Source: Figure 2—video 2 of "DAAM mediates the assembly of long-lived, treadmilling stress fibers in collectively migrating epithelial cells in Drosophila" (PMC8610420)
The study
The authors film living egg chambers dissected from adult Drosophila females. Each egg chamber is a cluster of germ cells surrounded by a follicular epithelium, and at the stage studied (stage 7) the basal surfaces of the follicle cells crawl collectively along the surrounding basement membrane. The authors ask how stress fibers, which are contractile actomyosin bundles at the basal surface, behave in these cells.

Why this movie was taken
It is part of the basic description of stress fibers in otherwise untreated cells. One follicle cell is shown optically isolated, so its neighbours are not visible and the surroundings are black. The single greyscale channel is MRLC-GFP, the GFP-tagged regulatory light chain of myosin II (Spaghetti Squash), which labels stress fibers but not leading-edge protrusions. Imaging is a single plane near the basal surface by near-TIRF microscopy, one frame every 20 s; the printed clock runs from 0 to 59 min. Scale bar 5 µm.

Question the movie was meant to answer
What happens to individual stress fibers in a follicle cell over about an hour?

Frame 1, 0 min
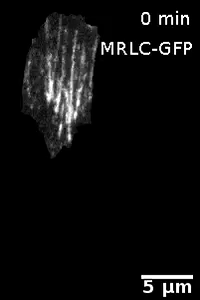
The follicle cell uses its basal surface as a crawling foot. Integrin-based adhesions grip the basement membrane, and stress fibers, which are actin bundles cross-linked and tensed by myosin II, run between those adhesions. In migrating cells generally, actin-driven protrusions advance the front while contractile bundles carry tension to the substrate and help the rear follow. That creates a problem: a bundle anchored to a fixed matrix should be left behind as the cell body passes over it, so it must be dismantled, slide, or be rebuilt at one end. Following MRLC-GFP for an hour tests which of these happens to individual fibers.

At the start, the cell already holds a mature array of roughly parallel fibers along its long axis, the longest spanning most of its roughly 14 µm length, as expected if they align with the direction of travel. Myosin is unevenly loaded: it is concentrated in thick, partly merged segments toward the tapering end, and thinner and more punctate toward the broad end. The tapered tip itself has little organized myosin, so it may be protrusive or newly spread membrane not yet crossed by fibers. One frame cannot show direction, but that tip is probably the front.

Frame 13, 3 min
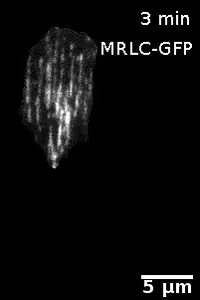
The cell is crawling toward its tapered end, which confirms that end as the front: in about 3 minutes the tip advances roughly 1 µm and the blunt rear retracts slightly more. Stress fibers are being added at the front as it moves. The tip, nearly free of organized myosin at the start, first gains faint puncta, then a continuous MRLC bundle reaching a bright spot at its very end. Short segments along one flank likewise become longer parallel fibers. Probably actin assembles from new adhesions behind the leading edge and myosin then loads onto it; this label shows only the myosin.

At the rear, fibers that ran almost to the trailing edge now stop short of it or look fainter and broken, while the densest central myosin has barely moved relative to the substrate. So the cell seems to pass over anchored bundles, favouring rebuilding at the front with loss behind over wholesale sliding, though a few minutes cannot show whether one fiber does both.

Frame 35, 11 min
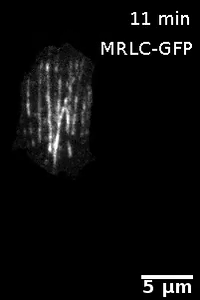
The front is widening by spreading its flanks rather than extending the tip. The tip stalls until about 7 min while thinly labelled shoulders push forward on both sides, leaving a broad front by 11 min. The rear meanwhile retracts steadily, about 1.6 µm in 8 min.

Fibers in the middle and front of the cell stay nearly put as it passes over them. The bright oblique bundle keeps its forward end where the tip was at 3 min, and membrane now extends beyond it, as expected of a substrate-anchored end, though adhesions are unlabelled. The tangled central myosin resolves into an inverted V, probably as neighbouring bundles lose or merge material. Beside it, a forward and a rearward segment become one long fiber.

New assembly follows the spreading: faint puncta in one shoulder drift back roughly 1 µm as they become a short, separate fiber by 11 min, and puncta appear in the other. At the rear, fiber ends do not only vanish. Myosin in the rear third is carried forward at about 0.2 µm/min, close to the speed of the trailing edge, and one spot on a central fiber moves about 2 µm. The rear ends therefore slide, probably because their adhesions yield to tension, while the fiber between them and the stationary middle must shorten or lose material.

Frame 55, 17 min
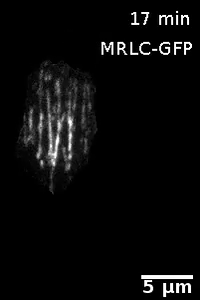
Individual stress fibers now appear to treadmill, but their two ends also move inward. Front and rear of the cell each advance about 1.7 µm. One flank fiber extends forward by 12–13 min by joining puncta ahead of it, then shortens from behind, so by 17 min its brightest part covers largely new ground. A neighbouring fiber also lengthens forward while its rear part fades.

Myosin does not behave alike along the array. Mid-cell features are nearly stationary, while features in the rear third move forward at about 0.23 µm/min, almost as fast as the trailing edge. At the front, a punctum that appears near the leading edge at about 14 min moves rearward by more than 1 µm in about 4 min, meeting the fiber behind it. Such flow is what actin insertion at a front adhesion would produce, or contraction could be pulling in a weakly held precursor. So one fiber can gain material in front while its rear end slides up and shortens.

The oblique bundle barely moves, but by 17 min a thin myosin strand continues from it to the newly advanced tip, probably a new front segment beyond the older anchorage. The inverted V comes apart as its apex weakens, and its other arm fuses with the short fiber ahead. End-to-end joining therefore builds long fibers too, and may help realign the array with migration.

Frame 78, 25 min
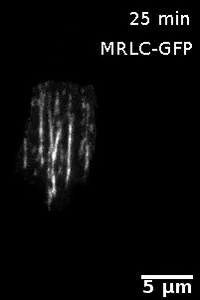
The cell steps forward again, and its fibers grow at the front while their middle parts stay put. The front holds still until about 20 min, the tip then gains more than 1 µm within about a minute and mostly pauses, while the rear retracts about 1.9 µm in 8 min.

The clearest case is the bright fiber beside the converging pair. MRLC puncta appear ahead of it by 19–20 min and are incorporated by 22 min, extending it about 1.4 µm. The leading punctum moves rearward roughly 1 µm over the interval as the fiber takes it in, while the rear end of the bright segment shifts forward only about 0.5 µm. Forward sliding of a whole fiber would carry front material forward, so this favors assembly at the front. The rearward rate, about 0.2 µm/min, is close to the ~0.25 µm/min at which dorsal stress fibers of cultured U2OS cells elongate from their adhesions [PMC4714978]. The thin strand to the old tip also brightens into a thick bundle, suggesting that myosin loads progressively onto a newly built segment, probably as tension and adhesion mature.

Growth is not uniform: a neighboring fiber gains forward puncta, then loses them by 25 min, perhaps because that new end failed to anchor stably. The fork of the converging pair does not move, yet a compact myosin spot near the rear of a thin central fiber advances about 1.7 µm with the trailing edge. Rear ends are thus carried forward as well as eroded.

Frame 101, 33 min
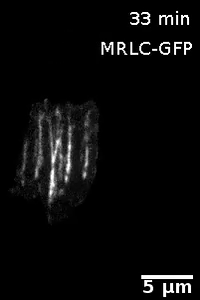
The follicle cell takes another forward step, and its fibers again turn over. The rear retracts steadily by about 2 µm, while the tip stalls until about 30 min and then advances roughly 1 µm within about a minute, so the cell shortens before it re-extends. A faintly labelled shoulder spreads with the tip, opening ground not yet crossed by fibers.

The fork of the converging pair stays fixed while its oblique arm loses about 1 µm from behind, which argues against the whole pair sliding. Rear ends do move, though: the compact myosin spot near the rear of the thin central fiber shifts forward a further 0.8 µm, slower than the trailing edge, which closes on it. Ahead of the fork, tangled strands consolidate into one straight, bright bundle, probably as myosin draws neighbouring filaments together. Only a thin strand follows the new tip, as after the previous step.

On one flank, scattered puncta organize into a short segment and join the end of a longer fiber by 33 min. Its outer neighbour also lengthens forward. The bright fiber beside the fork does not lengthen; its myosin becomes enriched toward the front, so growth is evidently intermittent and fiber-specific.

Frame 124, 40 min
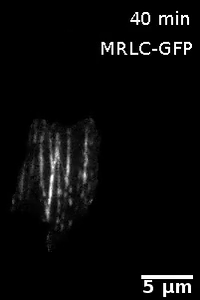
The follicle cell moves another step, and its central bundle shows myosin loading onto a new front segment. The rear retracts steadily by about 1.7 µm, and the front gains about 2.3 µm by 40 min, most of it after 38 min. The isolating outline flickers by 1 µm or more between successive frames at the faint tip, so briefer advances and dips there cannot be read as protrusion or retraction.

The thin strand left ahead of the fork at 33 min becomes a thick, straight bundle, carrying the bright end about 1.5 µm forward, whereas the fork shifts only about 0.4–0.7 µm. Slight unzipping or slip could explain that shift, but sliding alone cannot account for the growth.

Rows of MRLC puncta appear in the newly spread shoulder after 37 min, probably as nascent fibers or extensions. One flank fiber redirects its front end inward at about 35 min, perhaps by joining a different anchored strand. Another extends about 1.2 µm by 39 min, but that end fades by 40, again suggesting unstable anchorage. Behind them, rear ends are carried forward: the compact spot at the rear of the central fiber, now caught by the trailing edge, moves about 2 µm with it, while myosin at mid-cell moves only about a third as fast.

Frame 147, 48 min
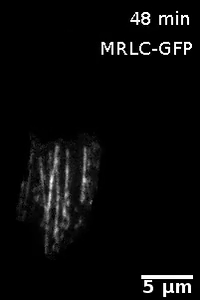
Several fibers now show both halves of treadmilling at once, and a flank fiber makes the best case against wholesale sliding. A bright myosin spot within that fiber shifts only about 0.3–0.4 µm, while its rear end recedes by nearly 2 µm and a faint segment ahead fills in by 44-45 min, carrying the solid front about 2 µm forward. Its neighbour toward the cell's centre likewise incorporates puncta in front as its rear draws up with the trailing edge, which retracts about 1.4 µm. Myosin in the rear third as a whole moves forward at about 0.14 µm/min, against about 0.03 at mid-cell, so rear loss combines forward sliding with disassembly.

The rows of puncta seen in the new shoulder at 40 min mature into a long, nearly continuous fiber beside the central bundle, so they were probably nascent fibers. The fork resolves as one arm fades. Near 41 min the narrow tip seems to jump about 3 µm back and forth within single 20 s frames, which is the isolating outline changing and not the cell; from 44 min onward the front mostly holds a little beyond its earlier position. A thin strand links the central bundle to this tip. That bundle dims by 46-48 min, perhaps through myosin loss or redistribution, though bleaching or focus could contribute.

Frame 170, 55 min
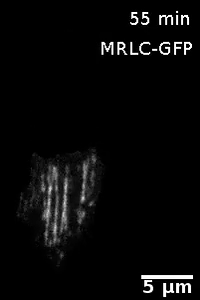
The rear half of treadmilling dominates this interval: the follicle cell shortens its fibers behind faster than it builds ahead. The trailing edge retracts steadily by about 1.4-1.9 µm, and the fibers lose similar lengths at their rear ends. In the flank fiber, the rear comes forward by about 1.4 µm while the front end stays fixed, so the fiber as a whole does not slide. Its inner bright spot creeps forward roughly half a micrometer and material behind it moves faster, so the rear half is partly drawn toward the fixed front as well as dismantled. The converging pair's rear junction erodes, leaving two nearly parallel fibers.

Assembly continues locally. Beside that pair, loosely arranged myosin ahead of a thin fiber consolidates into one straight, bright bundle. Scattered puncta ahead of the flank fiber condense into a patch that moves rearward about 1 µm and nearly meets the fiber's front end by 55 min. It is probably a precursor of the next extension, pulled or pushed back toward a stationary end.

The central fibers' front ends recede by roughly 0.5-0.8 µm by 50 min, then hold. From about 53 min, faint puncta mark new ground beyond them, but no continuous strand yet reaches them. The earlier extension may have anchored poorly, though a small focus shift could contribute.

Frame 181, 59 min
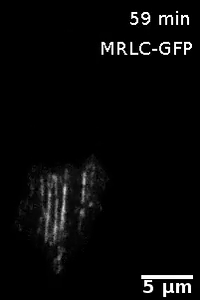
The follicle cell is laying down new fiber segments ahead of the array while shortening continues behind. The puncta seen ahead of the central fibers at 55 min line up there into a short strand, still separated from those fibers by a weak gap. The front appears about 0.8 µm farther on by 57 min, but this comes in a single frame at a faint edge, so the strand is better evidence of progress than the outline. The patch ahead of the flank fiber likewise condenses into a compact spot with a thin strand running forward, probably myosin gathering on newly anchored actin, but it has not clearly fused.

Behind, the trailing edge retracts about 0.6-1.1 µm. The flank fiber shortens by roughly 1 µm from its rear while its front end stays fixed, and the central fibers' rear ends recede similarly.

Summed over the hour, the rear has moved about one original cell length, yet a parallel array persists. Individual fibers therefore probably endure by treadmilling: they add segments in front, often from puncta that move back to meet them, hold nearly still at mid-cell, and shorten behind as their rear ends slide forward and disassemble.

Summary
The follicle cell crawls on its basal surface over the basement membrane, using myosin-bearing stress fibers that appear anchored at mid-cell. Over 59 min its rear moves about 14 µm, roughly one original cell length and including about 1 µm of whole-field drift, and its tip about 11 µm, so the cell ends shorter. The rear retracts steadily. The front makes sustained gains near 21 and 31 min and again around 36-45 min, but briefer tip jumps come from the flickering outline that isolates the cell. Along the array myosin converges: it is nearly still at mid-cell, moves forward at about 0.15–0.2 µm/min in the rear third, and drifts slowly rearward near the front. At the front, MRLC puncta appear in newly spread ground, often move back to join existing fibers (14-17, 19-25 and 48-55 min), or mature into new ones (40-48 min). Thin strands thicken as they gain myosin (17-25 and 33-40 min). At the rear, fiber ends are carried forward and lost, and from 48 to 55 min shortening outpaces growth. Fibers also join, converge and separate: an inverted V forms by 11 min, and a later fork resolves by 48-55 min. A parallel array survives, though dimmer and with fewer prominent fibers; much of the dimming comes in the first 20 min, when neighbouring cells in the companion film dim too, so bleaching or focus probably contributes.

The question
Individual stress fibers probably persist by treadmilling: they add segments in front and shorten behind while their middle parts barely move. The rear ends are not simply dissolved in place. One compact myosin spot rides near the trailing edge for about 6 µm between 17 and 45 min, and another film of this study shows the last paxillin-marked adhesion of a fiber sliding forward while the inner adhesions stay put. The flank fiber shows turnover best. A spot near its front end at 33 min lies well inside the fiber by 55 min, having moved only about 1 µm or less while about 2 µm of new fiber formed ahead of it and the rear end came forward. The movie answers clearly for this fiber and partly for the rest, because merging and splitting blur identities over the hour. Actin and adhesions are unlabelled here, so their turnover is inferred.

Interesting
First, myosin flows inward from both ends of the array. Contraction may pull in weakly held ends, or actin inserted at front adhesions may push new segments rearward. I am confident of the motion and unsure of the cause. Photobleaching marks on actin along one fiber, filmed with paxillin, would separate insertion from sliding; mild Rho kinase inhibition would test the need for contraction.

Second, some front extensions fade within minutes (25, 40 and probably 48-50 min) while others thicken. Stable adhesion may select which segments survive. The fading is fairly clear, the cause a guess, and focus could contribute. Co-imaging MRLC with paxillin or talin, and partly reducing integrin, would show whether failed ends lack mature adhesions.

Third, fibers merge and realign: tangled strands straighten into single bundles (25-33 and 48-55 min), and a forked pair becomes nearly parallel. Myosin may zip neighbouring bundles together, or misaligned arms may simply be eroded. I am confident of the rearrangement, not the mechanism. Photoactivating actin in one arm would distinguish transfer from loss.

